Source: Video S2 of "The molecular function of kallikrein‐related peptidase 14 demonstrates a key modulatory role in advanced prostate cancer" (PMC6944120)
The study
The authors examine KLK14, a secreted serine protease, in prostate cancer. They measure its expression in patient samples and cell lines, and express it from a doxycycline-inducible promoter in the human prostate cancer line LNCaP to look for its substrates, the genes it affects and its effects on cell behaviour.

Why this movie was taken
It is part of the basic description of the engineered cells. The cells are LNCaP carrying inducible wild-type KLK14 with GFP fused to its C terminus. Green is KLK14-GFP, gray is a cytoplasmic dye (cell tracker) and blue is the nucleus (Hoechst). It is a single-panel live fluorescence time-lapse, one frame every 4 min, 46 frames, with the printed clock running from 0 to 3 h. Scale bar 5 µm. The microscope type and the time since induction are not stated for this movie. Video S1 has the same caption.

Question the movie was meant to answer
Where in a living cell is the tagged KLK14 found, and does its distribution change over time?

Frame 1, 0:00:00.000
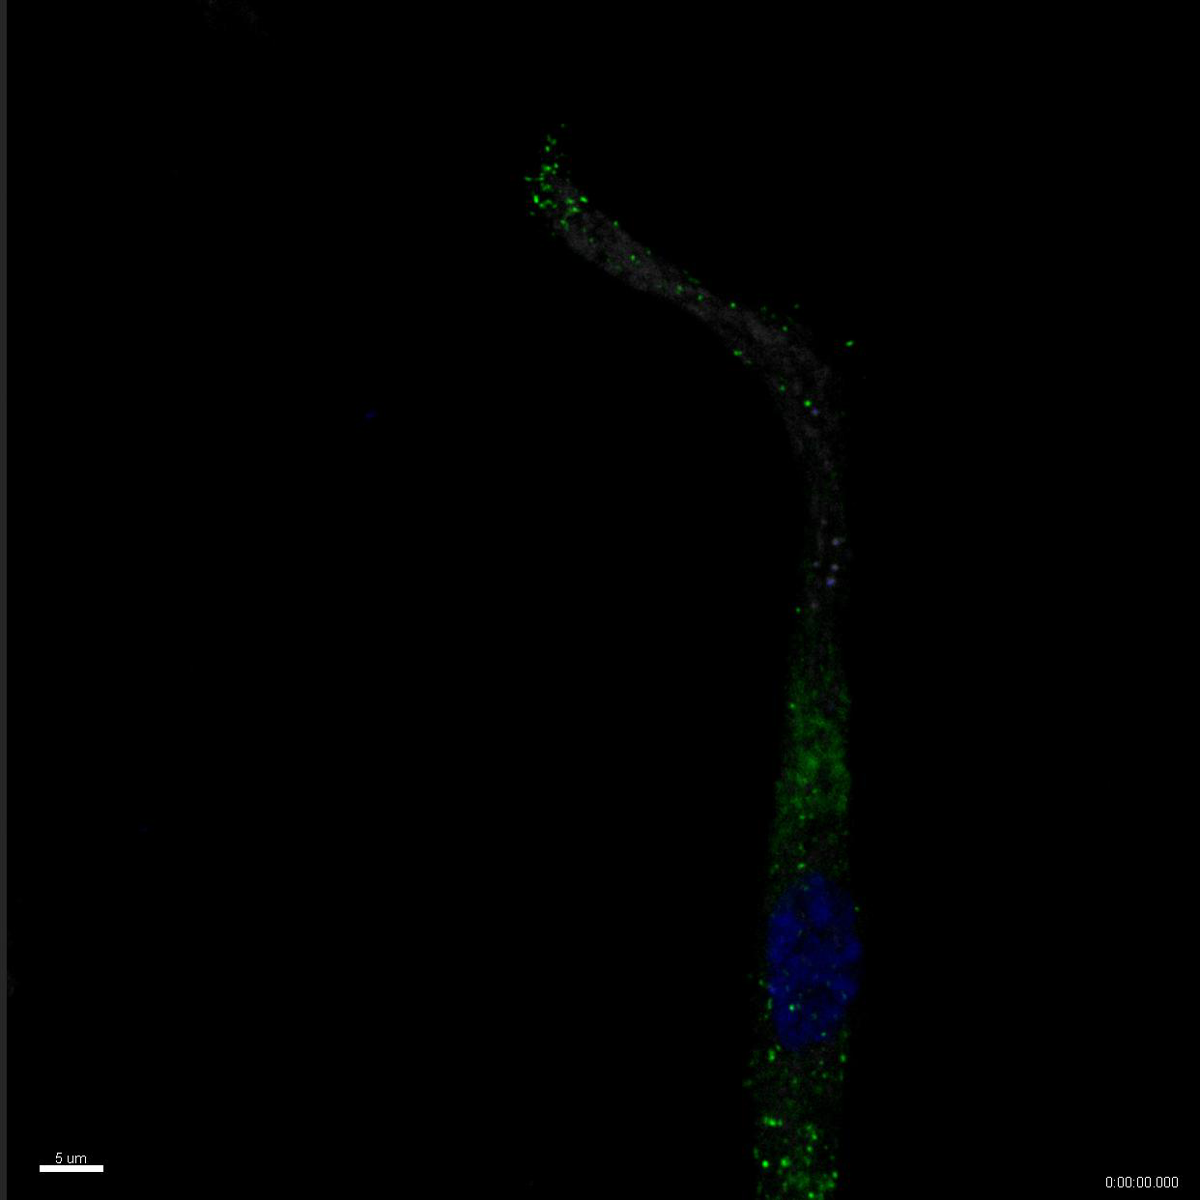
This is an LNCaP prostate cancer cell making KLK14-GFP from an induced transgene. KLK14 is a secreted protease: its signal peptide sends it into the ER, and it passes through the Golgi into vesicles that fuse with the plasma membrane. The pro-enzyme is activated by cleavage near its N terminus, so a C-terminal GFP should follow both forms, although GFP alone cannot report activity or prove the fusion is intact. The movie asks where this cargo sits and whether it moves.

The cell is already expressing and is strongly elongated, with a long, bent process filled by the cytoplasmic dye. KLK14-GFP forms a diffuse, mesh-like pool in the cell body at the base of the process, probably ER and Golgi, though no organelle marker confirms this. Elsewhere it is packaged in discrete puncta, dense on the far side of the nucleus, sparse along the shaft and clustered at the process tip, as if carriers accumulate there before release. Endosomes or lysosomes could look similar. The nucleus largely excludes the protein; the few puncta over it probably lie above or below. Some puncta sit just beyond the dye-filled outline, either in thin membrane protrusions or already outside the cell. Direction of transport cannot be read from one frame.

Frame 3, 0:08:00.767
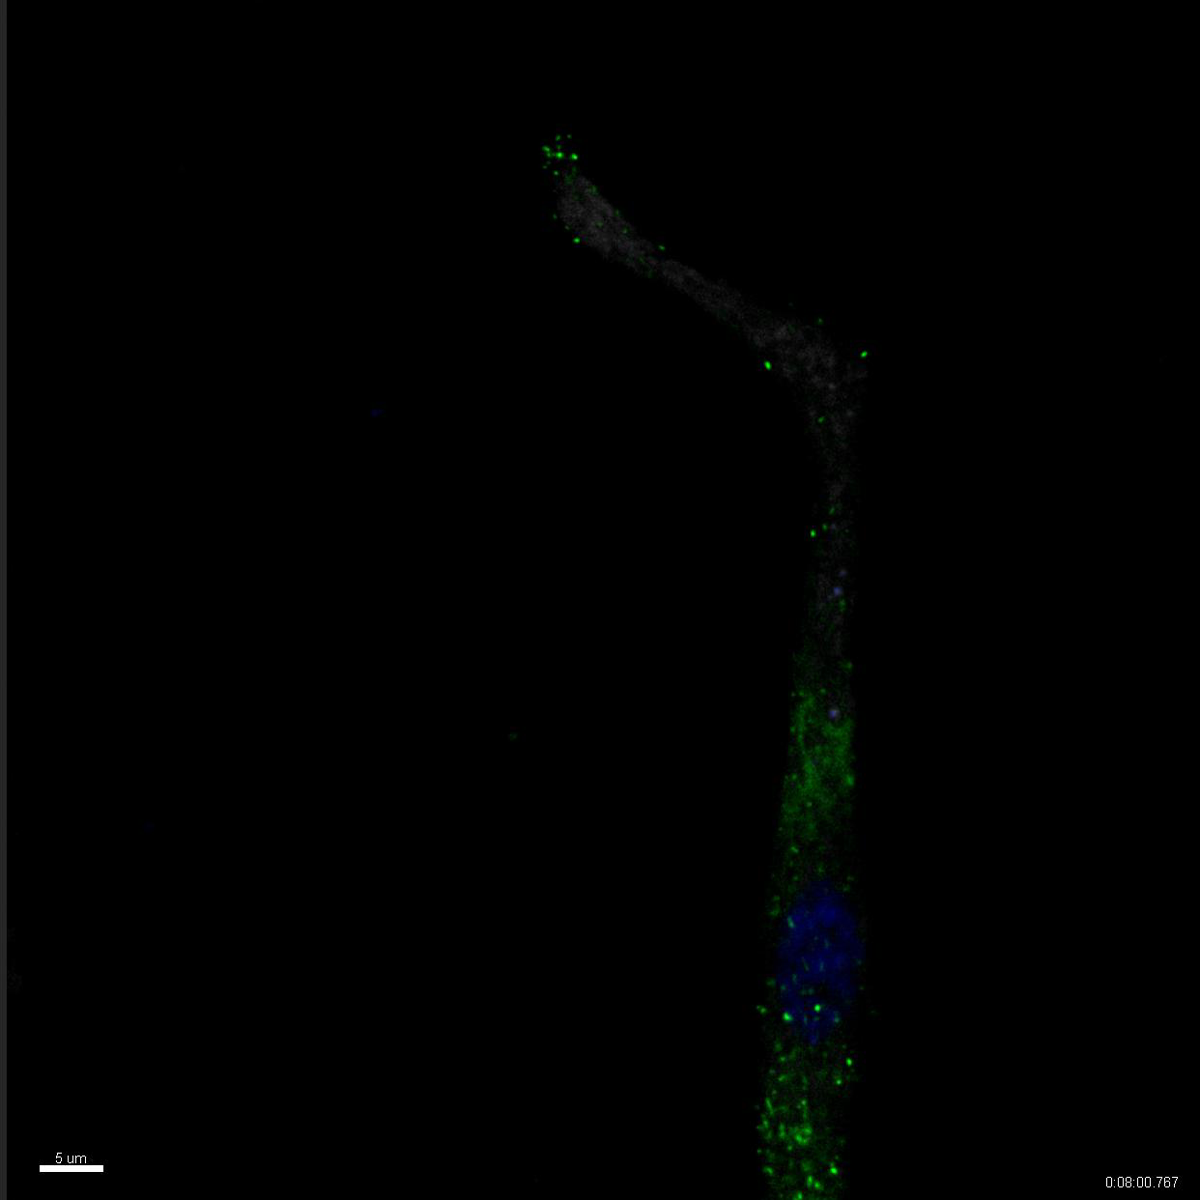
The cell keeps its main KLK14-GFP pool in place while the vesicle-like carriers around it rearrange within minutes. The mesh-like pool between nucleus and process stays put, as expected of ER or Golgi cargo being steadily replenished. At the process tip, puncta are still numerous at 4 min but form a smaller cluster by 8 min, and the shaft holds fewer too. Release, transport back toward the body or loss from focus could each explain this. Vesicles on microtubules can move about a micrometre per second, so individual carriers cannot be followed at this sampling.

The process also remodels, with its outer arm straightening and its bend becoming sharper. One punctum just outside the bend persists and shifts with it, favouring attachment to a thin protrusion over free release. More puncta, some elongated, now overlie a smaller, dimmer nuclear section; a focal shift toward the cytoplasm above or below it probably explains this better than nuclear entry.

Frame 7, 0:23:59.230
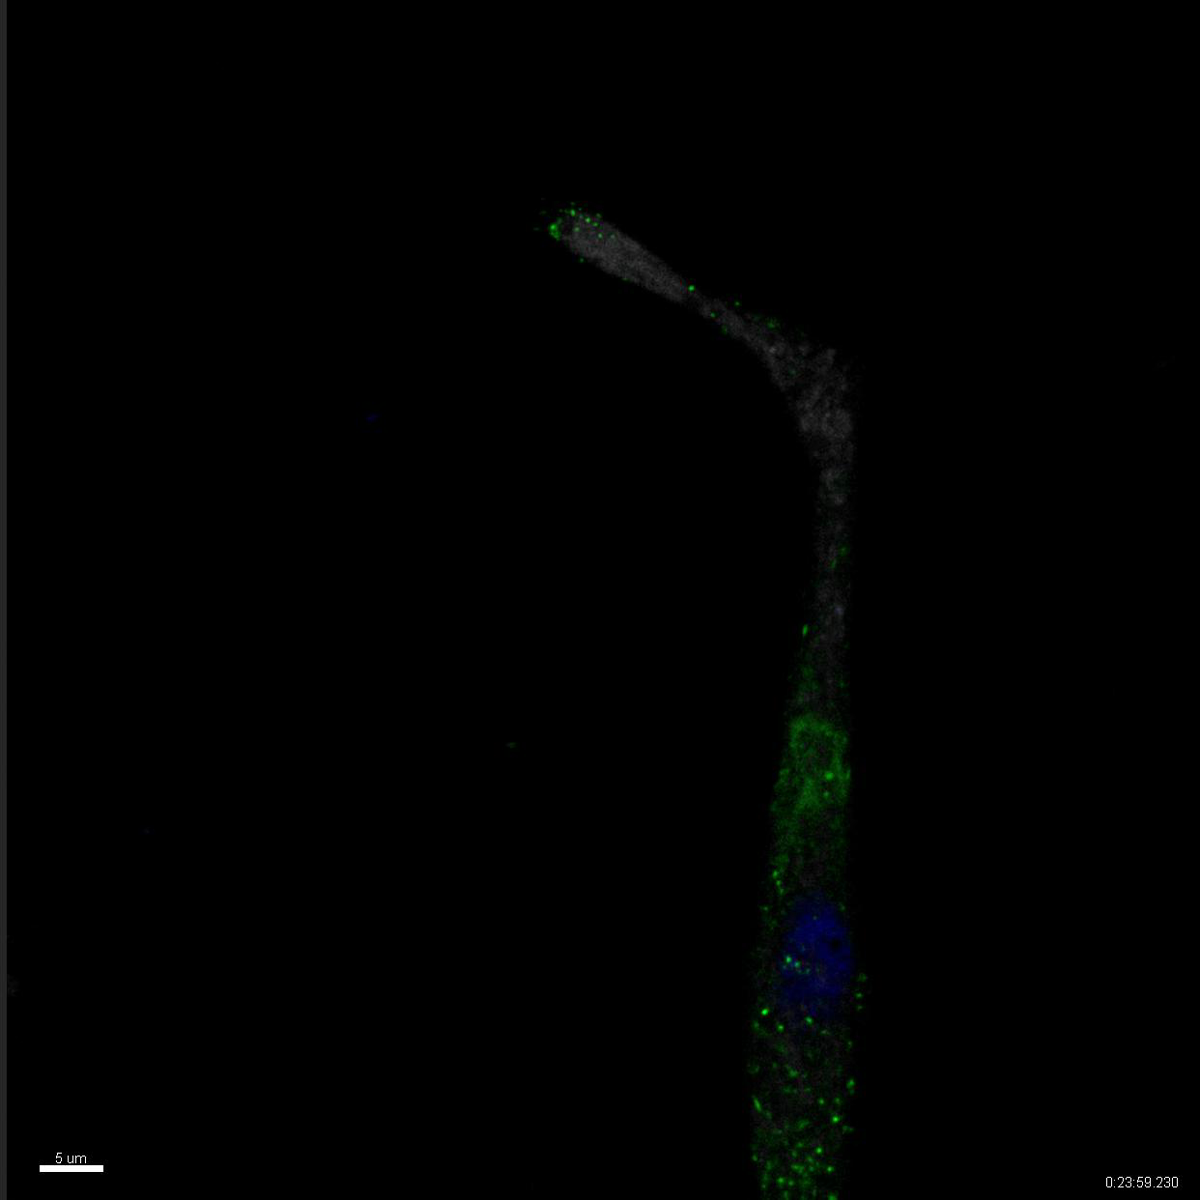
The cell keeps the same division of KLK14-GFP between a stable pool and changing carriers while its process pulls back. The tip draws several micrometres toward the cell body by 24 min, the outer arm thickens and the bend becomes rounder. Actomyosin contraction or loss of tip adhesion could do this, but neither is labelled.

The tip puncta move back with the retreating end. They extended beyond the dye at 8 min and now hug its edge, suggesting that many were in thin, dye-poor membrane that has withdrawn. The cluster regroups from frame to frame but persists, arguing against the lasting loss considered earlier. The punctum outside the bend is gone by 12 min, so its attachment remains unproven.

The main pool stays put and resolves into a mesh around a darker centre, perhaps Golgi or ER surrounding another organelle. Puncta over the nucleus change without building up, and its cross-section fluctuates, supporting carriers above or below rather than nuclear import.

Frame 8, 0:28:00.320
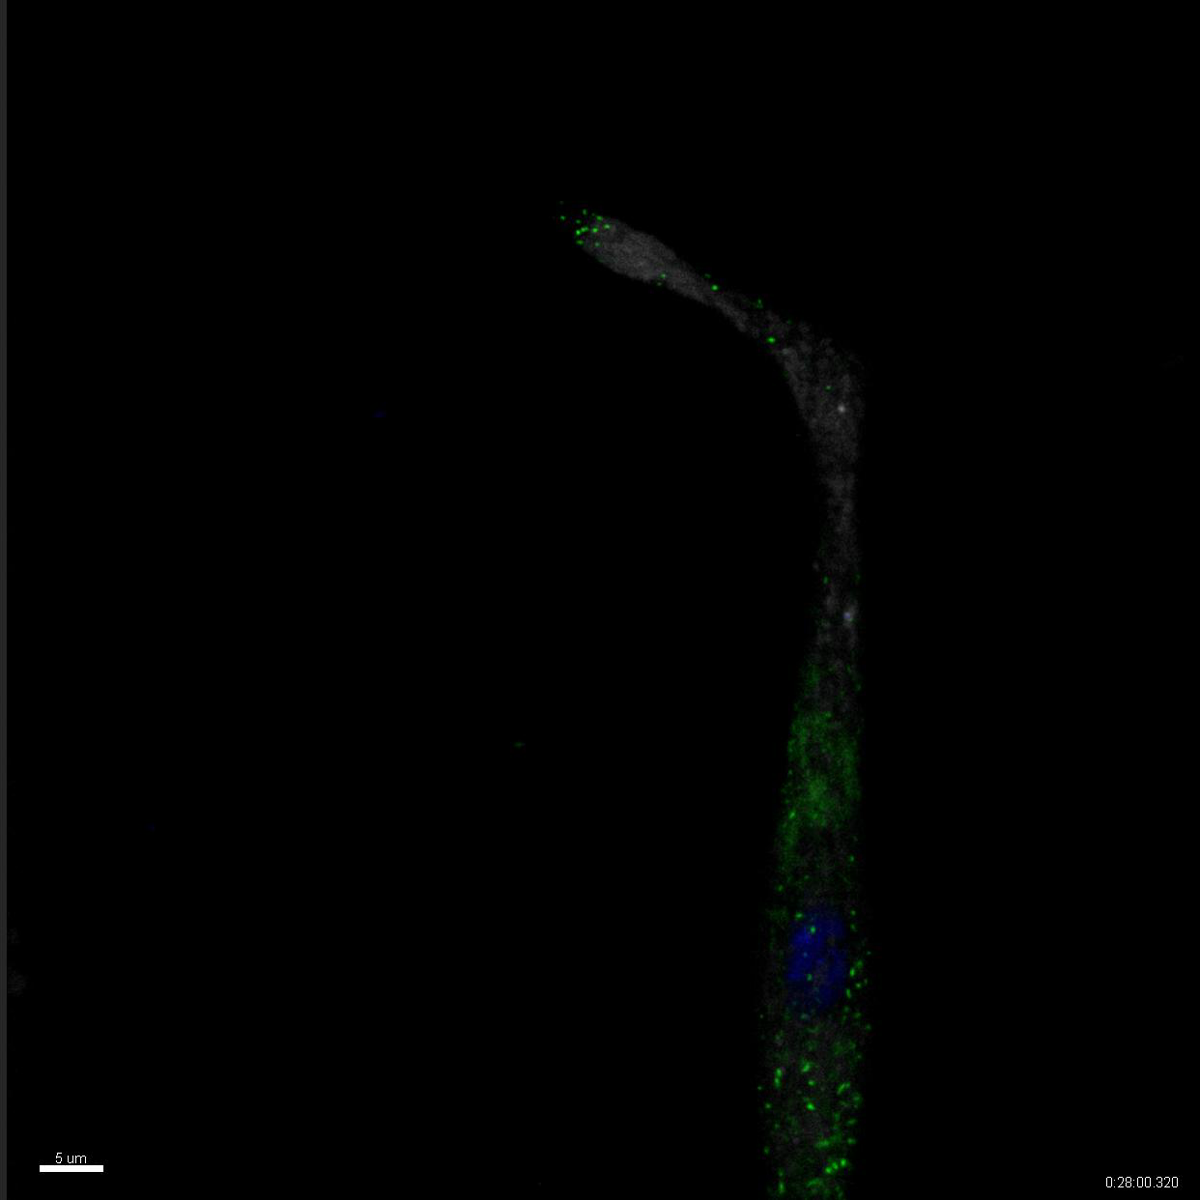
The cell keeps redistributing its KLK14-GFP carriers around a pool that stays between nucleus and process. Puncta now line one flank of the nucleus, where only a few lay at 24 min, while the opposite flank has thinned. Carriers may have moved along microtubules, or a slightly different plane may now be in focus. The compact group over the nucleus has given way to a few scattered puncta as the nuclear section narrows, again giving no sign of nuclear build-up.

The pool is more diffuse, and its rim around a darker centre is less distinct. This weakens the earlier idea of a fixed organelle enclosed by Golgi or ER; a changing section through a membrane network would also fit.

The process tip withdraws by roughly another micrometre, after allowing for a shift shared by background specks, and its end stays swollen with cytoplasm. Most tip puncta still cluster at its edge, a few beyond the dye, so the carriers retreat with the end, with no sign of en masse release.

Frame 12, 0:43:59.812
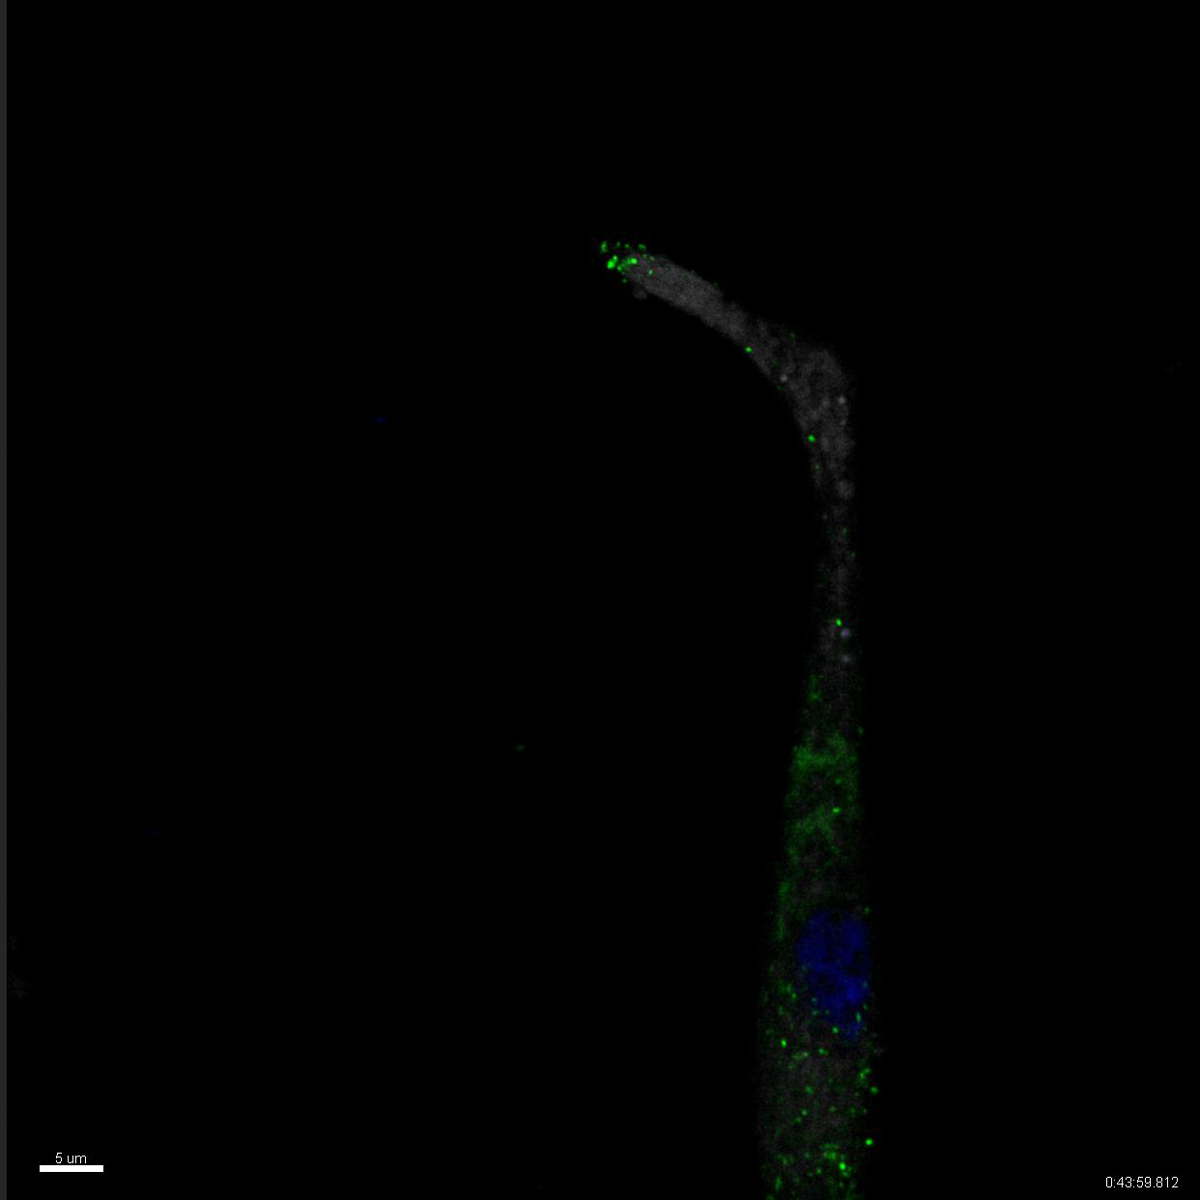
The cell goes on withdrawing its process and keeps its KLK14-GFP carriers at the retreating end. The tip comes in by roughly another 4 µm, and the narrow neck behind its swollen end fills out, as if cytoplasm were being gathered back into the arm. At 40 min a trail of puncta reaches beyond the dye-filled end; by 44 min the puncta form a tight cap that has followed it inward. This strengthens the case for carriers in or attached to thin membrane rather than freely released protein.

The pool resolves into arched strands around darker spaces over several frames, so my last note was too quick to doubt a structured compartment; Golgi or ER membranes remain likely but unmarked. The pool also fades by roughly 15%, although the dye in the same place does not.

Signal behind the nucleus falls by about a quarter and the puncta look sparser. Secretion, transport or a focal change could explain both losses; uniform bleaching fits poorly because the tip cluster grows no dimmer. The nuclear section broadens and lies nearer one flank, yet few puncta overlie it, mostly near its far end, further supporting nuclear exclusion.

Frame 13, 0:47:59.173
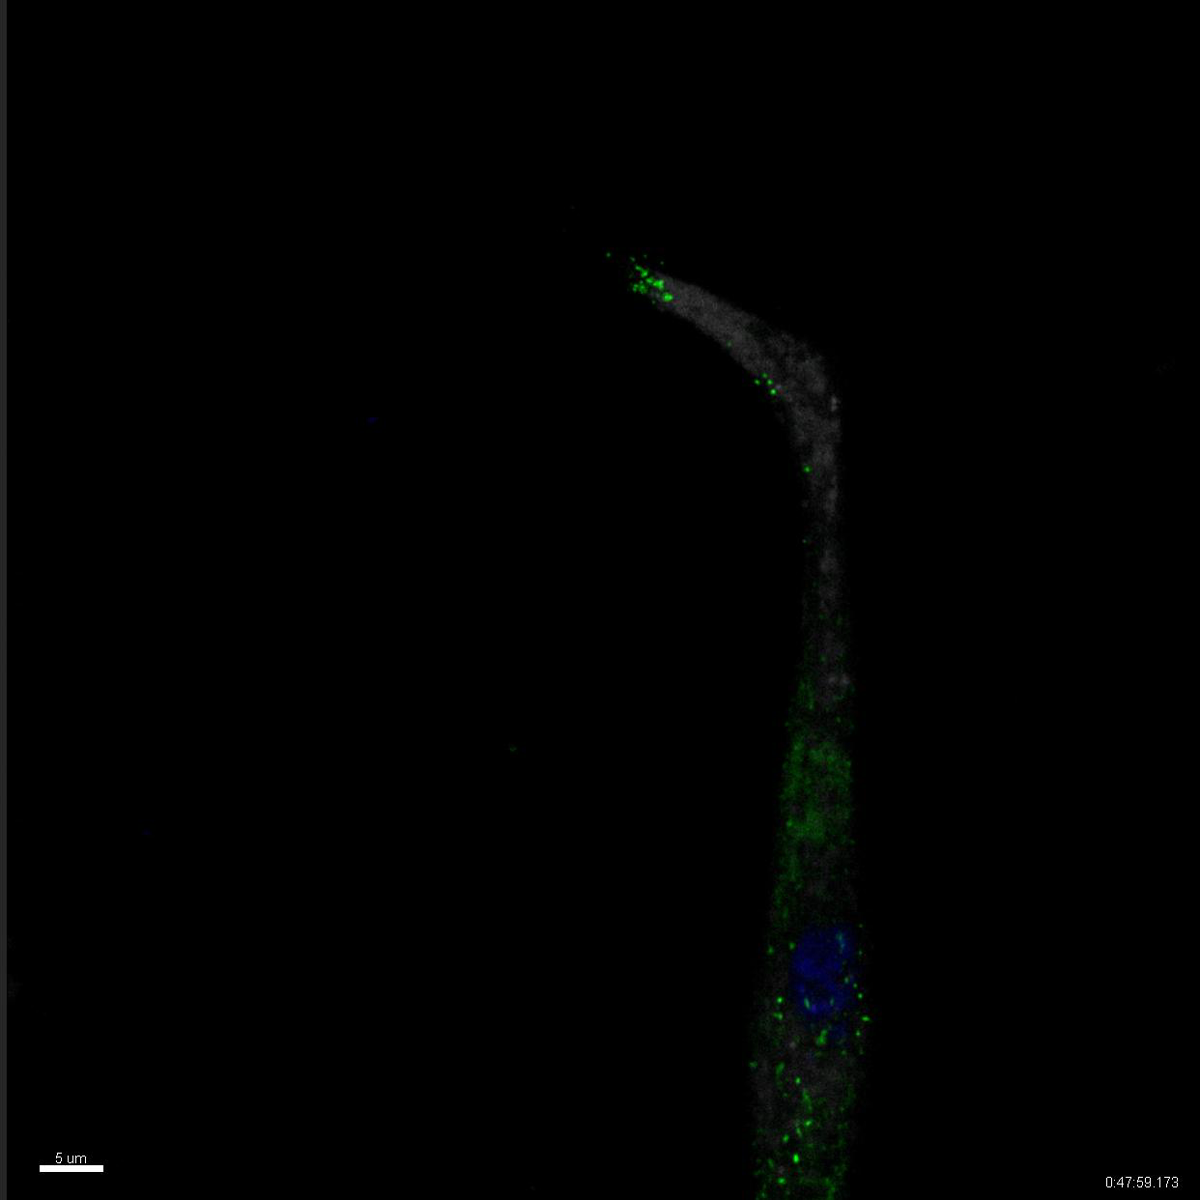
The cell speeds up the withdrawal of its process: after allowing for a small field shift, the tip comes in by 3–4 µm in just 4 min, about as far as over the previous 16. The outer arm now tapers smoothly into the bend, as if its cytoplasm were flowing back, probably under contraction or after an adhesion let go.

KLK14-GFP puncta travel with the tip and still form a dense cluster there. One lies beyond the cluster, near where the old tip was, perhaps on a trailing retraction fibre or already outside the cell. Four puncta now sit together at the inner edge of the bend, where 44 min showed only isolated ones; carriers may be gathering there, but their origin is unresolved.

The main pool stays put, though its strands blur into a more even haze. More puncta lie beside the nucleus, but the total signal behind it does not recover, so the earlier thinning stands and local carrier movement or a focal change is enough to explain the difference. Short curved puncta overlie the smaller nuclear section, probably in adjacent cytoplasm.

